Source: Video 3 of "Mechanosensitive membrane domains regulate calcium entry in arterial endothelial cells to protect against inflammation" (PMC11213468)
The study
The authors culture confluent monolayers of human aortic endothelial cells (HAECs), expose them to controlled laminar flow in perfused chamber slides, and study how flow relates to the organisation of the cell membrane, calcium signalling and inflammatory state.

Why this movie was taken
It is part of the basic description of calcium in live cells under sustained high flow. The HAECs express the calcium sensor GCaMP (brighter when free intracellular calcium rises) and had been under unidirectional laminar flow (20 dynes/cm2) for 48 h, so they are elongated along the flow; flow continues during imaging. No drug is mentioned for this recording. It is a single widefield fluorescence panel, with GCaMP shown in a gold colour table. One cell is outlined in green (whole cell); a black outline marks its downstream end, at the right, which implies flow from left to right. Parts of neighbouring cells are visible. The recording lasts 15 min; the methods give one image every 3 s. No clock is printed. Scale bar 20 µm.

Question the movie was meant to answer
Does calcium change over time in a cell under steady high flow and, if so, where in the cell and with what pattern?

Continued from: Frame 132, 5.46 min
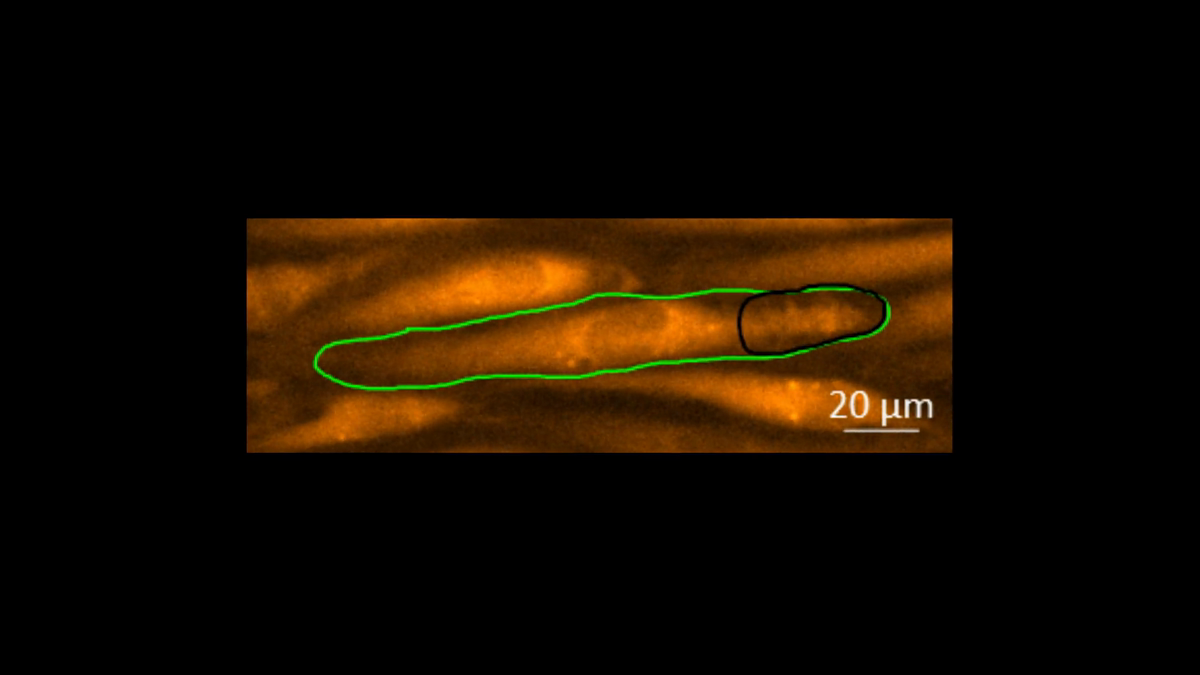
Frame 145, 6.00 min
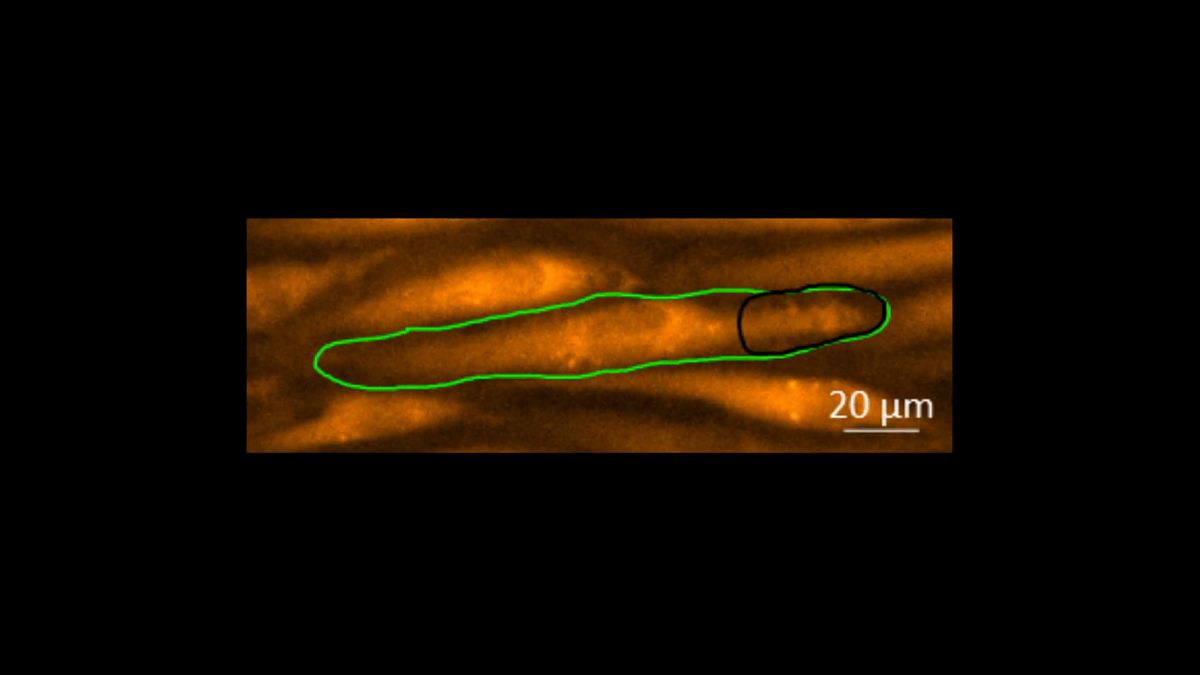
The downstream end stays quiet for the half minute after its third full burst. GCaMP there is at rest at 5.50, 5.75 and 6.00 min, and the mid-cell and upstream end show no calcium rise. This resembles the pause after the first burst, so a strong burst again leaves no sustained elevation. IP3 receptors may still be recovering and the local ER refilling, or the trigger may simply be absent. With 15 s between samples, only a briefer event could have passed unseen.

The neighbour lying just below the downstream end also holds steady through its thick middle, apart from slight shifts of its grains. The tip's large burst was therefore not followed by any visible response next door, so there is no sign of calcium signalling passing between these cells. Signals too small for GCaMP, or messengers other than calcium, could still pass.

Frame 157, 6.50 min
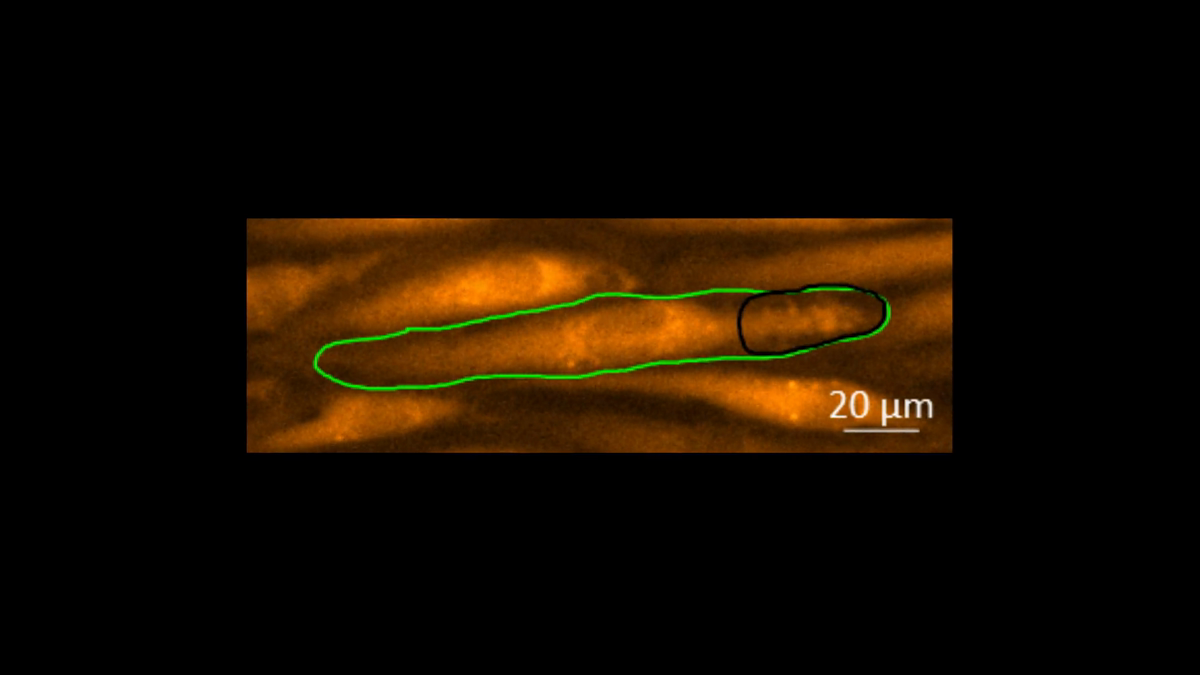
The downstream end stays near rest for a second half minute, now about 1.5 min after its third full burst. GCaMP in its patches is unchanged at 6.25 and 6.50 min, with no joined bright zone, and the mid-cell and upstream end show no calcium rise. The second burst came 75 s after the first, so if recovery is similar each time, this site may already be able to fire again. A missing trigger, such as too little channel opening or IP3, is then at least as likely as slow ER refilling.

The neighbour beneath the tip also holds steady. In the neighbour above, dark rounded areas near its tapering end shift and widen slightly. These are probably vacuoles or other organelles that exclude the cytosolic sensor, moving rather than reporting a calcium fall.

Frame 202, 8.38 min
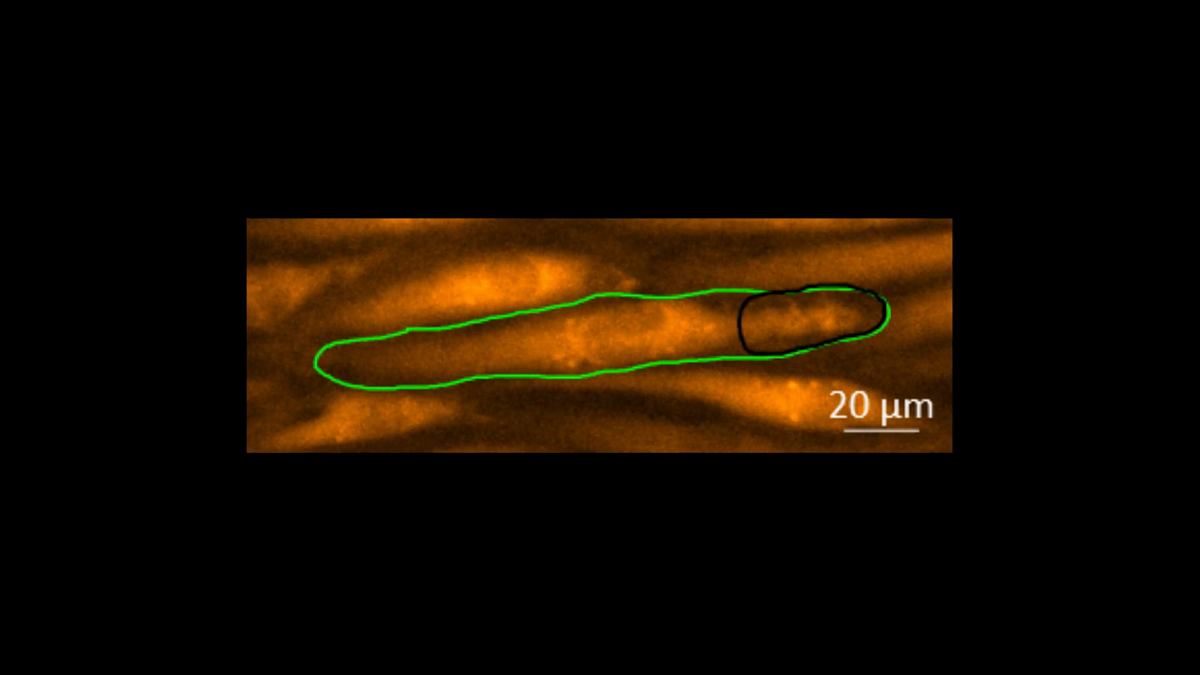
The downstream end produces two weak calcium rises, at 6.75 and 7.75 min, but no full burst. Each time GCaMP brightens in the patch nearest the tip and in the tapering cytoplasm beyond it for one sample, then falls back within the next 15 to 30 s. Each rise is about as strong as the weak events at 3.25 and 4.75 min and roughly a sixth of the last full burst. The mid-cell, upstream end and neighbours show no matching change, and by 8.25 min the tip is at rest.

The site is therefore not silent during this long gap between full bursts: it is still being triggered, but the responses stay small. Probably a few channels open and too few IP3 receptors are ready, or too little IP3 is present, to amplify the entry. Slow ER refilling alone is a weaker explanation, since this site gave a full burst after a shorter rest. The two rises are one minute apart, which may be chance.

Grains beside the mid-cell nucleus and in the neighbour beneath the tip rearrange slightly, probably organelle movement.

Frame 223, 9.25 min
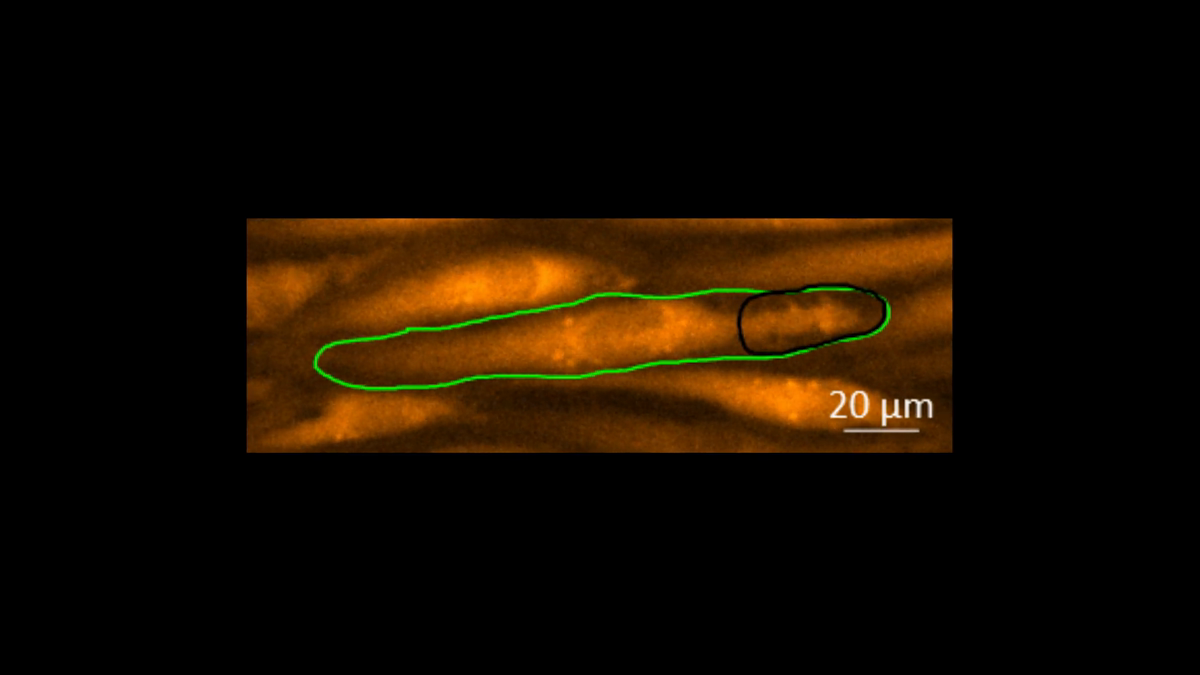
The downstream end fires its fourth full calcium burst, at the same site. GCaMP is at rest at 8.50 and 8.75 min, flares at 9.00 min and is back near rest by 9.25 min. It is brightest in the patch nearest the tip, but the rise covers about 19 µm at half height and takes in the older patch upstream, so calcium reaches farther inward than in the third burst. The mid-cell, upstream end and adjacent neighbours do not respond.

The site therefore stayed able to fire a full burst after four minutes of at most weak activity. No lift is seen one sample before this flare, which weakens the guess that slow influx primes each burst. A sudden channel opening, quickly amplified by IP3 receptors, would fit better, although priming shorter than 15 s would not be seen.

Another cell, cut off by the lower edge of the field, flares locally at 8.50 min and is at rest again by 8.75 min. A wider recording of this monolayer shows that the flare lies at the downstream end of that dim, elongated cell. Local downstream bursts are therefore not unique to the outlined cell, and here the two cells fired at different moments.

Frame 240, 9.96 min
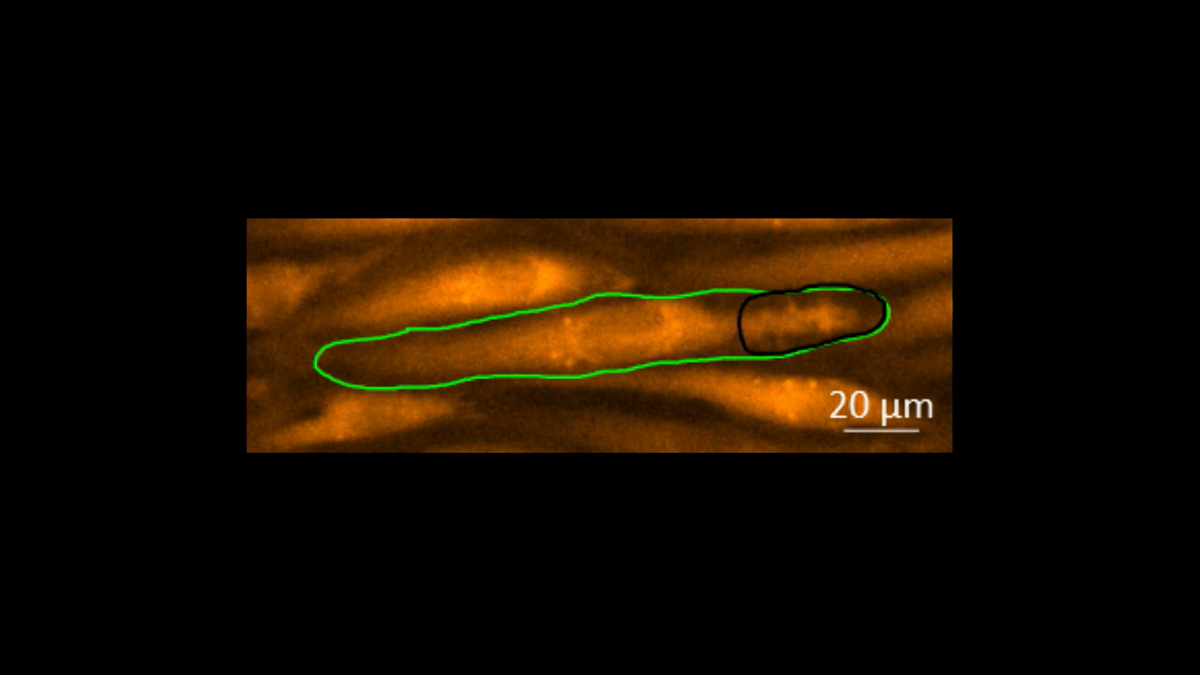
The downstream end returns to rest after its fourth full burst and fires no other in this interval. GCaMP in the patch nearest the tip is nearly at rest at 9.25 min, slightly lower at 9.50 min and slightly higher again at 9.75 min. This last change is much smaller than the weak rises seen earlier, and the tip beyond the patch barely joins in, so it is at most a trace of calcium. The mid-cell, upstream end and neighbours show no calcium rise.

Quiet periods also followed the first and third bursts, so strong release again leaves no lasting calcium elevation. Pumps probably hold the tip at its resting level while IP3 receptors recover and the ER refills, although an absent trigger would look the same.

In the neighbour beneath the tip, the small bright grains shift and one near its lower edge becomes less distinct. These are probably moving organelles or a slight focus change, since the surrounding cytoplasm does not brighten.

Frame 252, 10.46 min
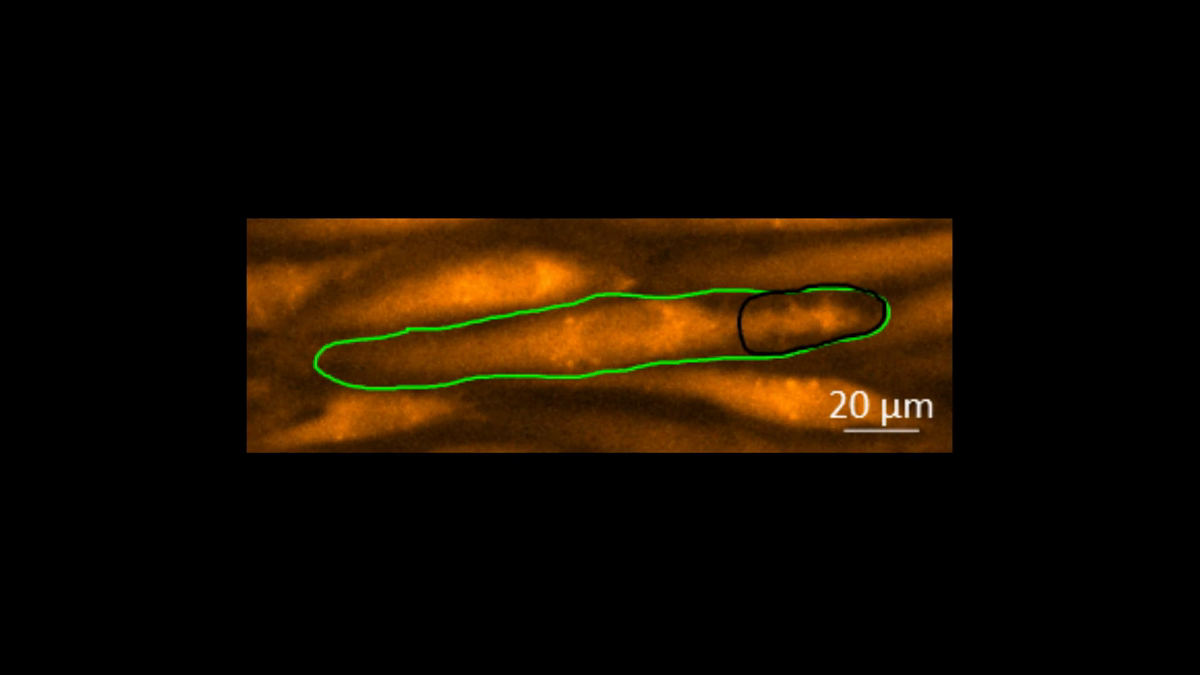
The downstream end fires again, one minute after its fourth full burst. GCaMP is near rest at 9.75 min, clearly raised at 10.00 min and still slightly raised at 10.25 min, so the calcium takes more than 15 s to clear. It is strongest in the patch nearest the tip and in the tapering cytoplasm just beyond it, with a weaker lift upstream. The mid-cell, upstream end and neighbours do not respond.

This lean toward the tip again suggests a source near the far downstream membrane, probably channel opening amplified by nearby IP3 receptors. The rise is about half as strong as the burst at 9.00 min, so fewer receptors may have been ready, or the influx may have been smaller.

The gaps between bursts are thus uneven rather than steadily lengthening. The site can recover enough for a moderate response within a minute, so the earlier spells without full bursts probably reflect a weaker trigger more than slow ER refilling.

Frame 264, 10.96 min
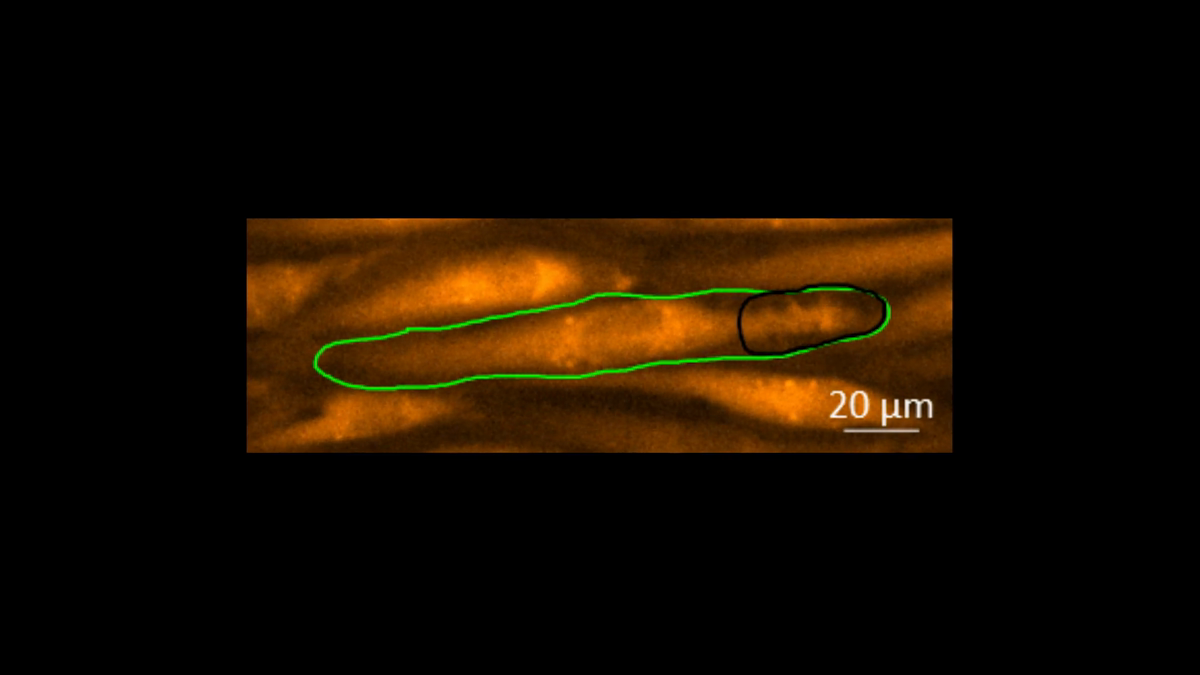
The downstream end settles back to rest after its moderate rise and fires no new burst. GCaMP in the patch nearest the tip has lost its small remaining excess by 10.50 min and holds the same level at 10.75 min, so the last calcium was cleared between 15 and 30 s after the rise was last slightly visible at most. The mid-cell, upstream end and neighbours show no calcium rise.

Even a moderate rise is therefore followed by quiet, as the strong bursts were. Half a minute is too short to tell recovering IP3 receptors from an absent trigger.

In the mid-cell, the nucleus stands out a little more clearly, and grains at its upstream edge and in the neighbour beneath the tip shift slightly. This probably reflects organelle movement or a small focus change, because the cytoplasm around them does not flare.

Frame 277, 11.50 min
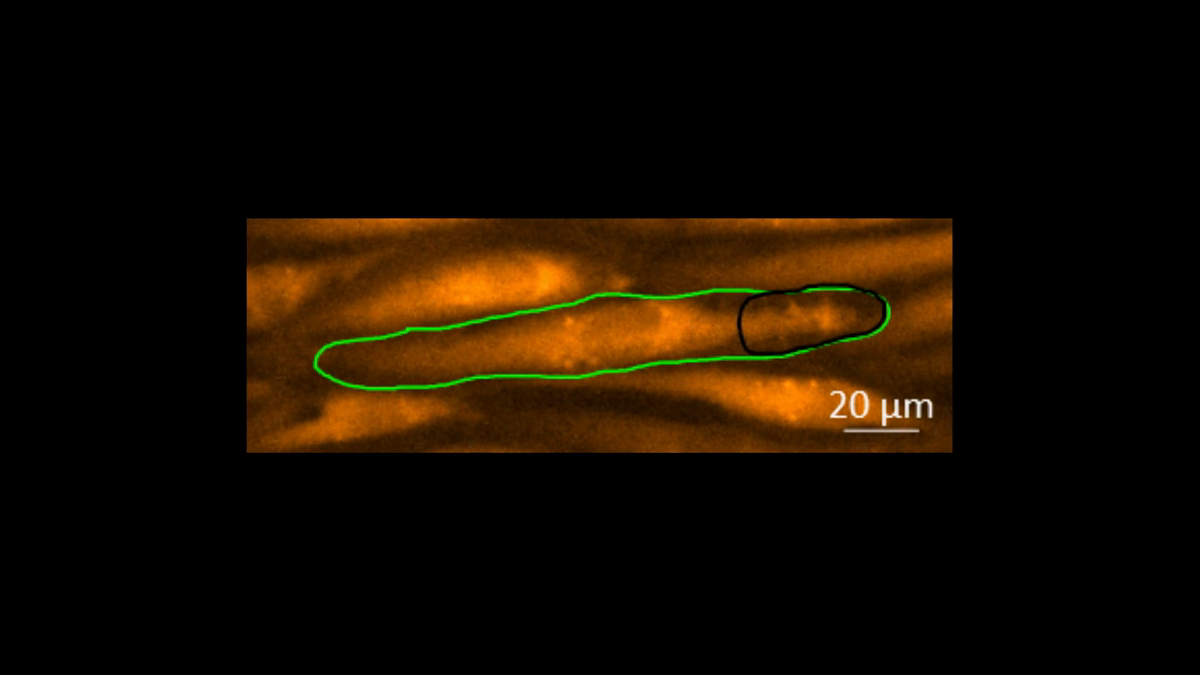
The downstream end fires again at the same site, one minute after its previous rise. GCaMP is at rest at 10.75 min, bright at 11.00 min, still slightly raised at 11.25 min and at baseline by 11.50 min. The rise fills about 10 µm, from the patch nearest the tip into the tapering cytoplasm beyond, while the older patch upstream changes little. The mid-cell, upstream end and neighbours do not respond.

The downstream lean repeats that of the last event, which strengthens the case for a source close to the far membrane, probably channel entry amplified by a few nearby IP3 receptors.

The last three rises, at 9.00, 10.00 and 11.00 min, come one minute apart to within the 15 s sampling, and the weak rises at 6.75 and 7.75 min had the same spacing. If the trigger is now more persistent, recovery of IP3 receptors or ER refilling could set this pace. So few gaps could still be chance, and the earlier two-minute stretch without any rise after 5.00 min argues against a fixed pacemaker.

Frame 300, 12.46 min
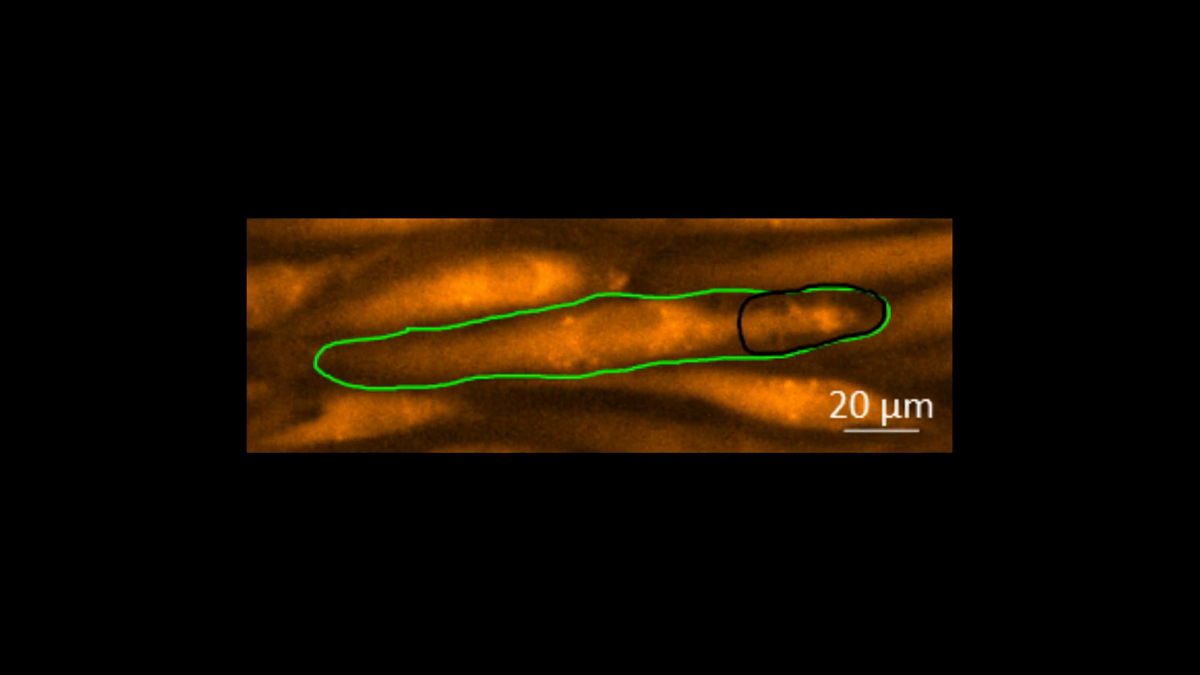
The downstream end fires another strong burst at the same site, again one minute after the last. GCaMP is at rest at 11.75 min, flares at 12.00 min and has mostly fallen by 12.25 min. The rise fills about 14 µm at half height, from a bright core at the patch nearest the tip into the tapering cytoplasm beyond, with a weaker shoulder upstream. The mid-cell, upstream end and neighbours do not respond. The core patch is still slightly brighter and broader at 12.25 min than before the burst, so the last calcium is being cleared or a little influx persists.

Four rises at 9.00, 10.00, 11.00 and 12.00 min make chance a weaker explanation for this spacing. Probably a steadier trigger now lets IP3-receptor recovery or ER refilling set the pace. A periodic disturbance in the perfusion could also impose it, but the neighbours' silence argues against this, and in a wider recording of this monolayer other cells fire at their own, different times.

